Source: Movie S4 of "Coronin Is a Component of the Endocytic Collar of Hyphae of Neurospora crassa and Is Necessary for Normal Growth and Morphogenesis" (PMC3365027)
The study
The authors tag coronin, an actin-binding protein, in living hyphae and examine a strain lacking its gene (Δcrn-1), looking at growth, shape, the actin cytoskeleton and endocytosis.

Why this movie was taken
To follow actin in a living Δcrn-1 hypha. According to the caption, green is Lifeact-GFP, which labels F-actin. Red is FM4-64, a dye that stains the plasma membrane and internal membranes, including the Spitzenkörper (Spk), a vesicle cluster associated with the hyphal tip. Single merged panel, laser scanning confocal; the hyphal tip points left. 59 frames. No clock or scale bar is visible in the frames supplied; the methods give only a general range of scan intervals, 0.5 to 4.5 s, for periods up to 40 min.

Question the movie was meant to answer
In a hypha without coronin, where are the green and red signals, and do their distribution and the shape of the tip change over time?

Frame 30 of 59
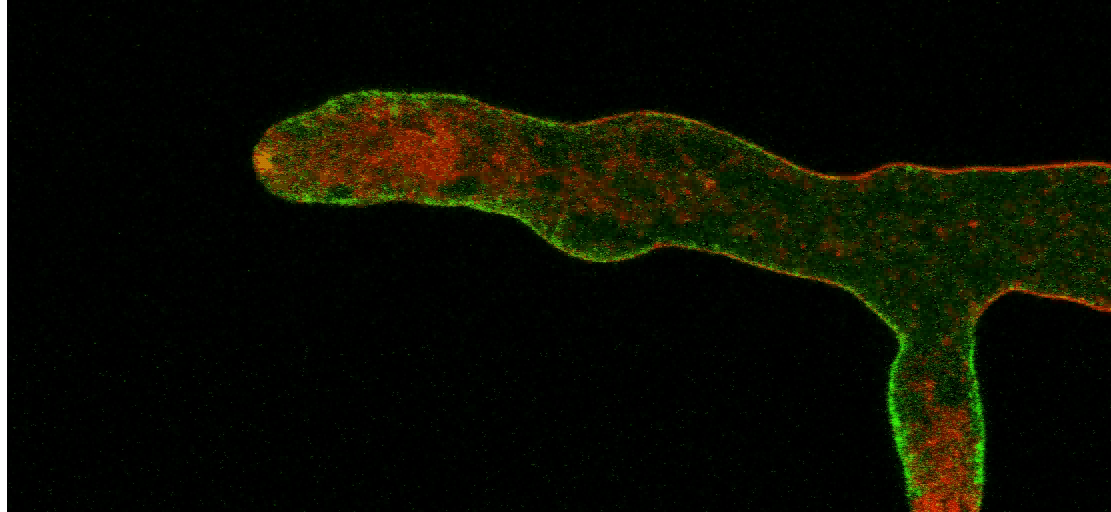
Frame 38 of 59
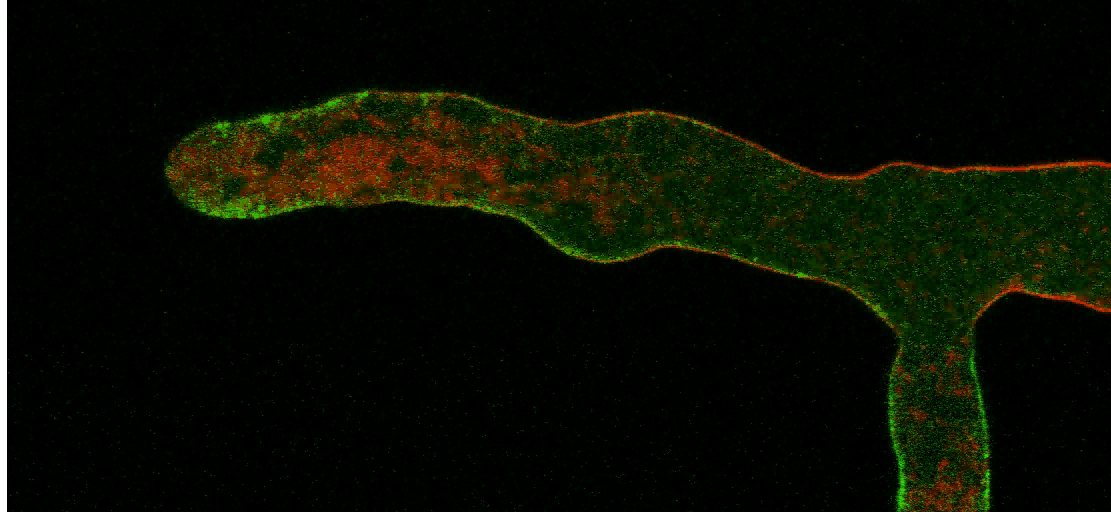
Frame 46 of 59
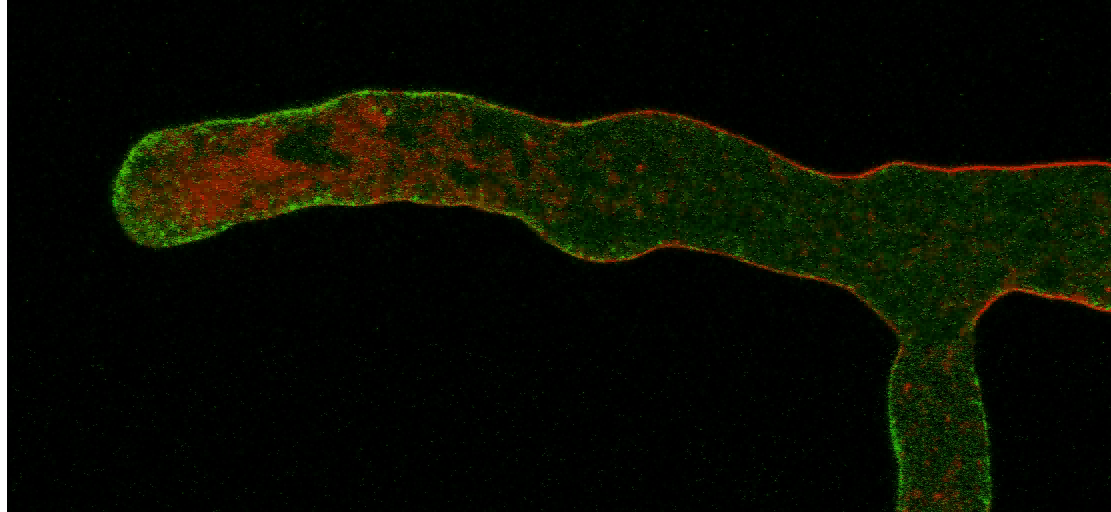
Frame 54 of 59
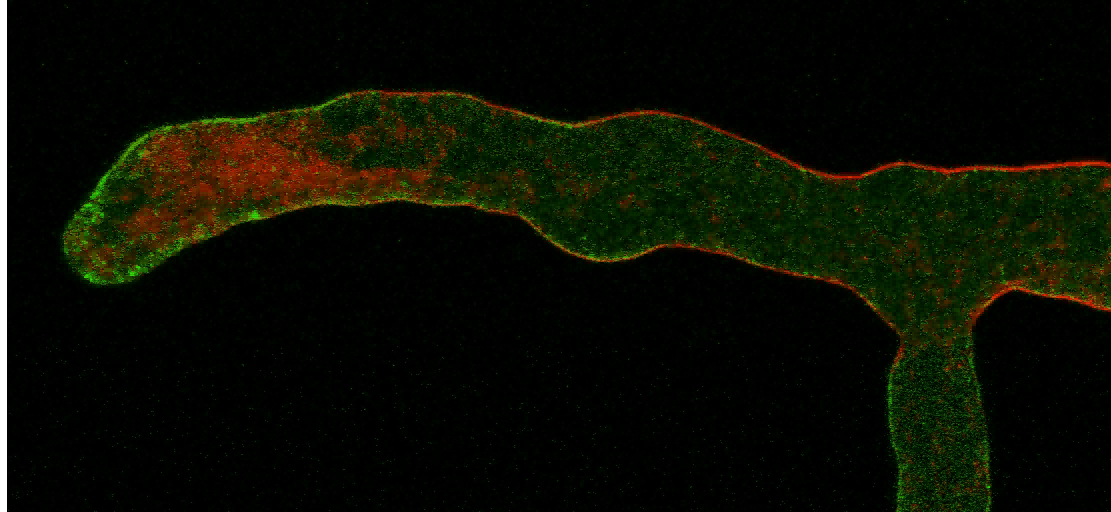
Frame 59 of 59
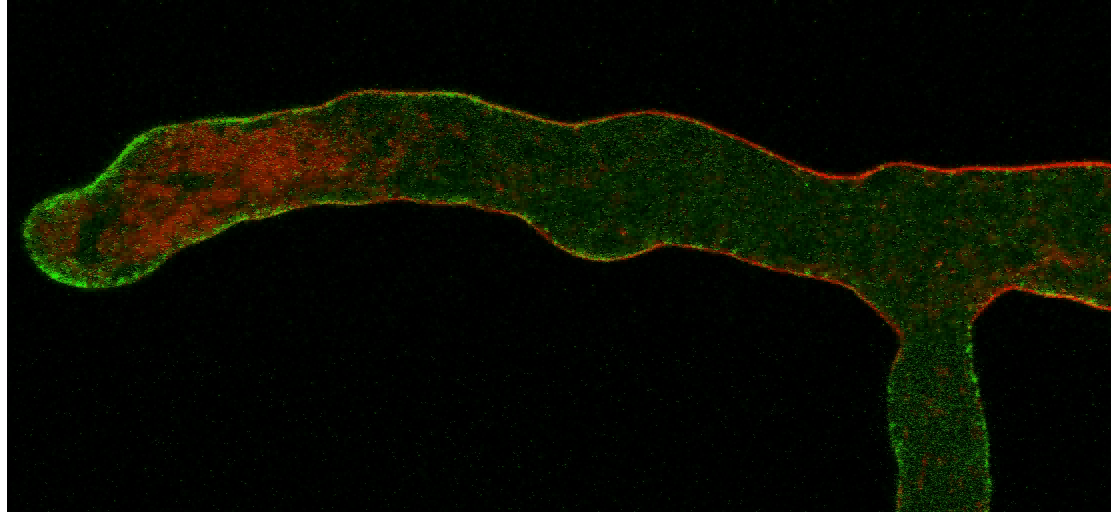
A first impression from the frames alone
Apical actin fills in after advance weakens and clears from the corner that resumes growth. Seen: the advance has already dropped by frames 42-44, before Lifeact covers the apex (45-47). Patches then clear from one corner as FM4-64 and growth return (49-50), and reappear over the apex after later slowing (54, 59). Inference: exocytosis or membrane expansion may exclude endocytic patches, so the actin cap would be a consequence of weakened secretion, not the first cause of polarity loss. Clearance and secretion onset are not resolved in time, so mutual inhibition remains possible. According to the notes, a wild-type hypha in the same study also shows patches over the apex when its spot is absent, so the mutant may differ in frequency and not in mechanism.

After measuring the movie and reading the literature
Actin patches cover fungal tip after growth slows
In one filament of a fungus lacking coronin, actin patches spread over the tip about two to three frames after it slowed, and growth restarted at one corner while patches were still there, so here the patches look more like a result of slowing than its trigger.

What cannot be settled comes first: there is no secretion marker, no acute block and no 3D view, so the cause is untested, and the main evidence is one hypha.

A growing hypha keeps actin patches, the sites of endocytosis, in a collar behind the tip. In coronin-less hyphae the authors saw the Spitzenkörper (Spk) vanish, growth seem to slow and patches move over the tip, and blamed a general failure of the actin system. Which comes first?

I outlined the hypha in every frame and compared wall advance with Lifeact at the apex. The reader's main order holds at frames 41-47: advance fell from 9.7 to 2.8 px per frame by step 43-44 while the apex was still patch-poor (0.62-0.67 of the flanks); it filled to 0.99-1.03 at 45-47. Of four late slowdowns, this is the one clean case; two show the same order with a confound and one is unresolved. Over the whole movie, apical green is anticorrelated with advance 2-3 frames earlier (r = -0.55; -0.70 without Spk frames) and not with the next step.

Two points need correcting. At the lower corner growth resumed at 46-48, before patches thinned and before a clear FM4-64 spot at 50-51. And at 54-56 patches and fast advance coexist in neighbouring sectors. At 19-26 and 36-39 no strong spot is present and no cap forms, so losing the Spk is not sufficient.

Other movies are mixed. Wild-type S2 shows one event in the same order, though about five brief dips later gave no full cap. In mutant S3 the order is unresolved, and two episodes have patches arriving before or with the slowing. Steady wild-type S1 shows no cap on its main tips. In the main movie, a joint regression leaves past advance just touching zero, and apical green also rises with Spk actin.

The simplest reading is that an expanding apex keeps patches out and they re-enter when expansion drops deeply or for long enough. A shared upstream failure with a slower patch response remains possible, as does a cap that prolongs a pause.

The idea is not new. A 2025 Neurospora study finds apical caps at low elongation rate and collars at high rate and proposes displacement by exocytosis; a review says the collar dissipates when growth stops. What I did not find in print is the reverse switch timed within one hypha and separated from Spk loss: a modest addition. Blocking secretion acutely while imaging patches with an exocyst marker would decide it.

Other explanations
1. Patches invade first and stop growth. For: in S3 patches rise before or with slowing in 2 episodes. Against: opposite lag in the main movie and in the S2 event; Spk loss without a cap at 18-20 and 36-37. About 12%; a cap that prolongs a pause is not excluded.
2. One upstream failure of the actin system disperses Spk and collar together (the authors' view). For: Spk and advance are coupled at lag 0-1 (r about 0.6); S3 fits simultaneous change. Against: cap separated in time from Spk loss in the main movie; same order in one wild-type event. A common cause with a slower patch response is not excluded. About 28%.
3. Passive geometry: patches assemble at fixed wall positions and catch up when the tip stops. A kinematic form of the best explanation; not separable here.
4. Artefact. Mask bias acts at lags 0/+1, not -2; thresholds do not matter; Spk frames were dropped. Focus changes and out-of-plane growth cannot be excluded. About 5%.

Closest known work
Nearest: PMC12387980 (opened), 'From Cap to Collar', N. crassa 2025: apical cap of fimbrin patches at low elongation rate without Spk; collar at high rate with Spk (germlings, branches, regenerating hyphae). Proposes that exocytosis displaces endocytosis; causality untested. Same: species, rate dependence, proposed mechanism. Left as new: the reverse, collar-to-cap switch timed in one established hypha, its lag after slowing, and its separation from Spk loss.
PMC7889276 (opened), review: the collar dissipates when growth stops. Same link, no lag or mutant.
PMC3365027 (source, opened): qualitative co-occurrence in mutant and wild type.
PMC3697460 (opened), Candida model: measured exocyst and patch distributions suffice for hyphal shape; no stop-start events in the passages read.
PMC12422587 (abstract only): Arp2/3 and fimbrin stay 12-14 s in A. nidulans patches; only a lead.

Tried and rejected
Local lag analysis with position and frame means removed dips at -2 (-0.34) and +1 (-0.29) without Spk frames; mask bias may feed lags 0/+1, so direction is claimed only from the whole-apex measure. High-pass filtering gave oscillating side lobes (positive at -5 and +6), not interpreted. S2 after frame 80 dropped because segmentation failed; before that the full-length S2 correlation showed no clear -3 peak. S3 stayed unresolved after a second metric. Frame interval from Fig. 5 is inconsistent between panels. The side branch was not measured. S5 and S6 not opened: FM4-64 only, no patch label.

